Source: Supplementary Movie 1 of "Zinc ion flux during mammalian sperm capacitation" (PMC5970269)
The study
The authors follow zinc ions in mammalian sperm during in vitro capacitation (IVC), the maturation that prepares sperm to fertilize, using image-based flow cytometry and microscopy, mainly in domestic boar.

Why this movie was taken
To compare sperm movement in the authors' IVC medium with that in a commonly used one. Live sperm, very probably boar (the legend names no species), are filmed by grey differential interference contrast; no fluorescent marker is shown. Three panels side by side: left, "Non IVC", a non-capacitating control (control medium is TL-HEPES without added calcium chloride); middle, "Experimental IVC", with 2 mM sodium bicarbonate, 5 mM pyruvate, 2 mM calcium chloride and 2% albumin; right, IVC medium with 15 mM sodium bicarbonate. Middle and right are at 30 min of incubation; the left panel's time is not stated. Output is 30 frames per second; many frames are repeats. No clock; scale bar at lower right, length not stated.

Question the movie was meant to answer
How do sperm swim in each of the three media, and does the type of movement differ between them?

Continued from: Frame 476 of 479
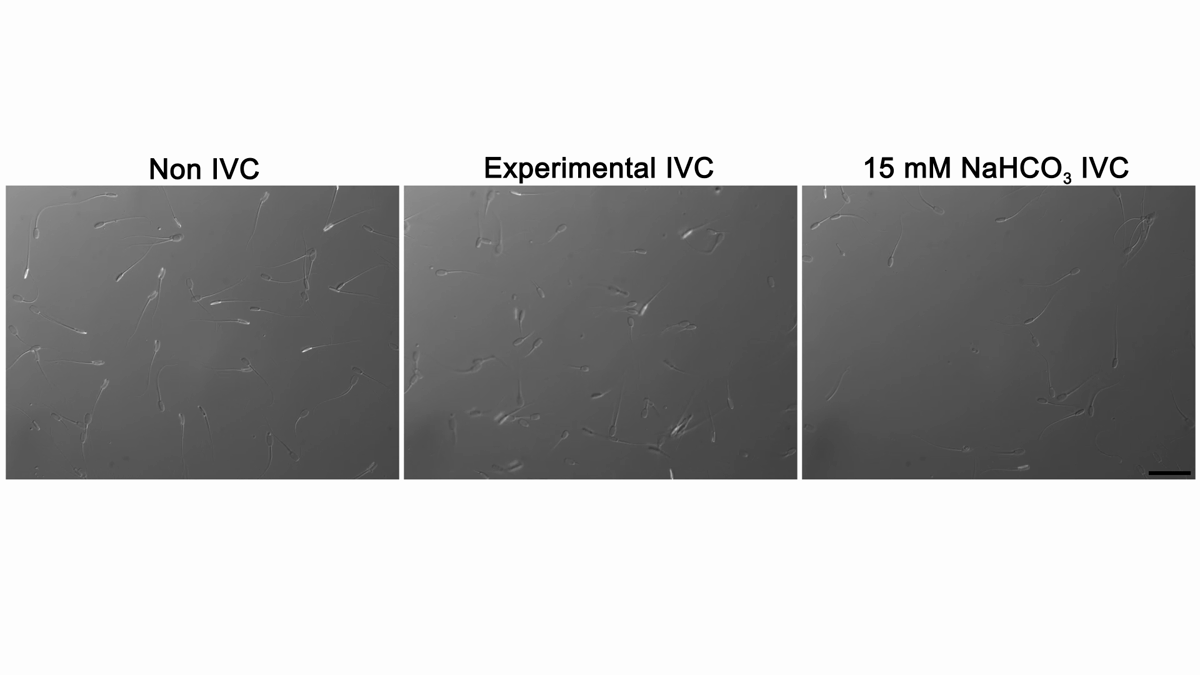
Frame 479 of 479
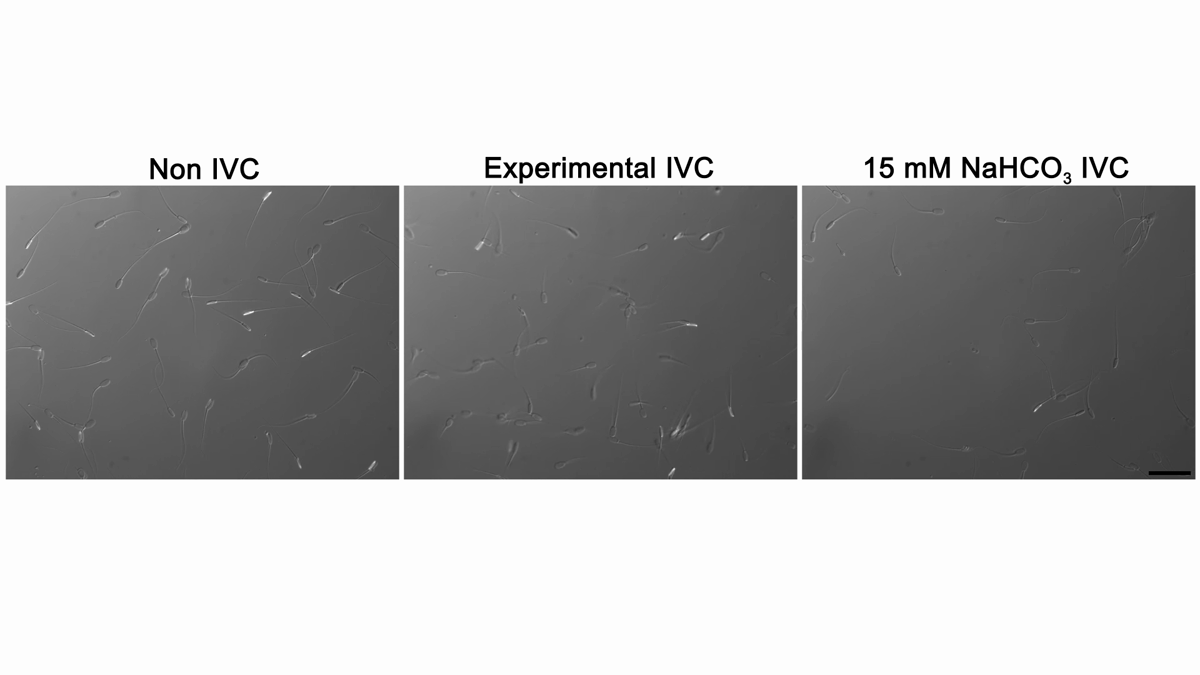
Control sperm bend their flagella actively but gain little ground: over only 0.1 s of playback most heads can be matched, and few shift by more than about a head length. One cell near the lower edge keeps its head almost in place while its tail swings through a large angle, and others flash from faint to bright where they are, so dynein's work goes largely into pivoting and rolling. A mid-field pair's outline changes from fairly straight to S-shaped, but two overlapping tails produce that, not hyperactivation.

In 2 mM bicarbonate, stationary cells keep their outlines while several heads around them can no longer be matched, consistent with larger displacement in the same time. The almost closed outline near the upper edge has opened into two separate heads, favouring crossing cells over a single deeply bent flagellum.

In 15 mM bicarbonate, the upper group and straight-tailed sperm persist, while at least one other cell bends its tail. The movie ends with a clear difference in travel between control and 2 mM, but without a kind of bending found in only one medium.

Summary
Mammalian sperm swim as axonemal dyneins bend the flagellum, using ATP. In other work, bicarbonate raises cAMP and PKA activity and quickens the beat, calcium entry can produce hyperactivation, and albumin removes membrane cholesterol. None of these steps is measured here.

Sperm were motile in all three media by 0.8 s of playback. Control sperm mostly crept, rocked, rolled and pivoted with gently curved flagella: free heads shifted about a quarter of a head length per tenth of a second, and several turned slowly in one sense (13.1–14.6 s). In 2 mM bicarbonate, free heads shifted more than twice as far and along straighter paths; one advanced about five head lengths in 0.9 s (9.0–9.9 s). The outer tails of most were blurred while stationary neighbours' tails were not, consistent with fast beating. In 15 mM bicarbonate, free sperm moved at an intermediate rate, often on curved paths with hooked or C-shaped tails, beside a large stationary share. One sperm held by its head near the upper group swung its tail round in one sense repeatedly, at its steadiest taking 2–3 s per turn, with pauses.

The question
The movie answers this partly. Control sperm mostly progress slowly or pivot (frames 255–269, 392–438, 476–479). Sperm in 2 mM bicarbonate travel furthest, beside a few anchored or immotile cells (frames 93–114, 269–299, 373). The 15 mM field mixes travellers with many stationary cells (frames 105, 255, 373, 479). The type of movement also differs: single 15 mM cells were followed through repeated deep bends while turning (frames 10–25, 403–415), as hyperactivation would look, whereas free 2 mM cells mainly went forward and their tails are too blurred to judge. Deep bends are not unique to capacitating medium: a control cell with a fixed head made them too (frames 462–476), though strongly bent tails were somewhat rarer there (about 15% of clearly outlined tails against 25% in 15 mM). A medium-specific switch to hyperactivation is therefore suggested in 15 mM, not demonstrated. About ten new images per second cannot resolve the beat, and one field per medium, differing ingredients and the unstated control time prevent assigning differences to bicarbonate.

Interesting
First, some sperm held in place beat strongly. The 15 mM cell by the group, and another stuck to a bright, stiff-tailed sperm, swing their tails through full turns in one sense. Human sperm tethered by the head rotate this way when their stroke is uneven (PMC5680276). I am sure of the rotation, less so that asymmetry rather than the nearby glass sets its sense. High-speed imaging of tethered cells at both glass surfaces, with and without calcium, would separate them.

Second, swimmers in 2 mM gather beside stationary sperm, and most leave (frames 299–373), while in 15 mM some stay attached to an immotile neighbour. This may reflect collision in one and adhesion in the other; confidence is moderate. Tracking contact times, with inert obstacles and altered cell density as comparisons, would test it.

Third, neighbours in the same medium range from travellers to cells with fixed outlines. This could mean uneven capacitation, or simply damage; I am sure of the range, not its cause. Tracking single cells together with viability, calcium and zinc dyes, then staining for PKA-substrate phosphorylation, would show whether signalling state predicts swimming.

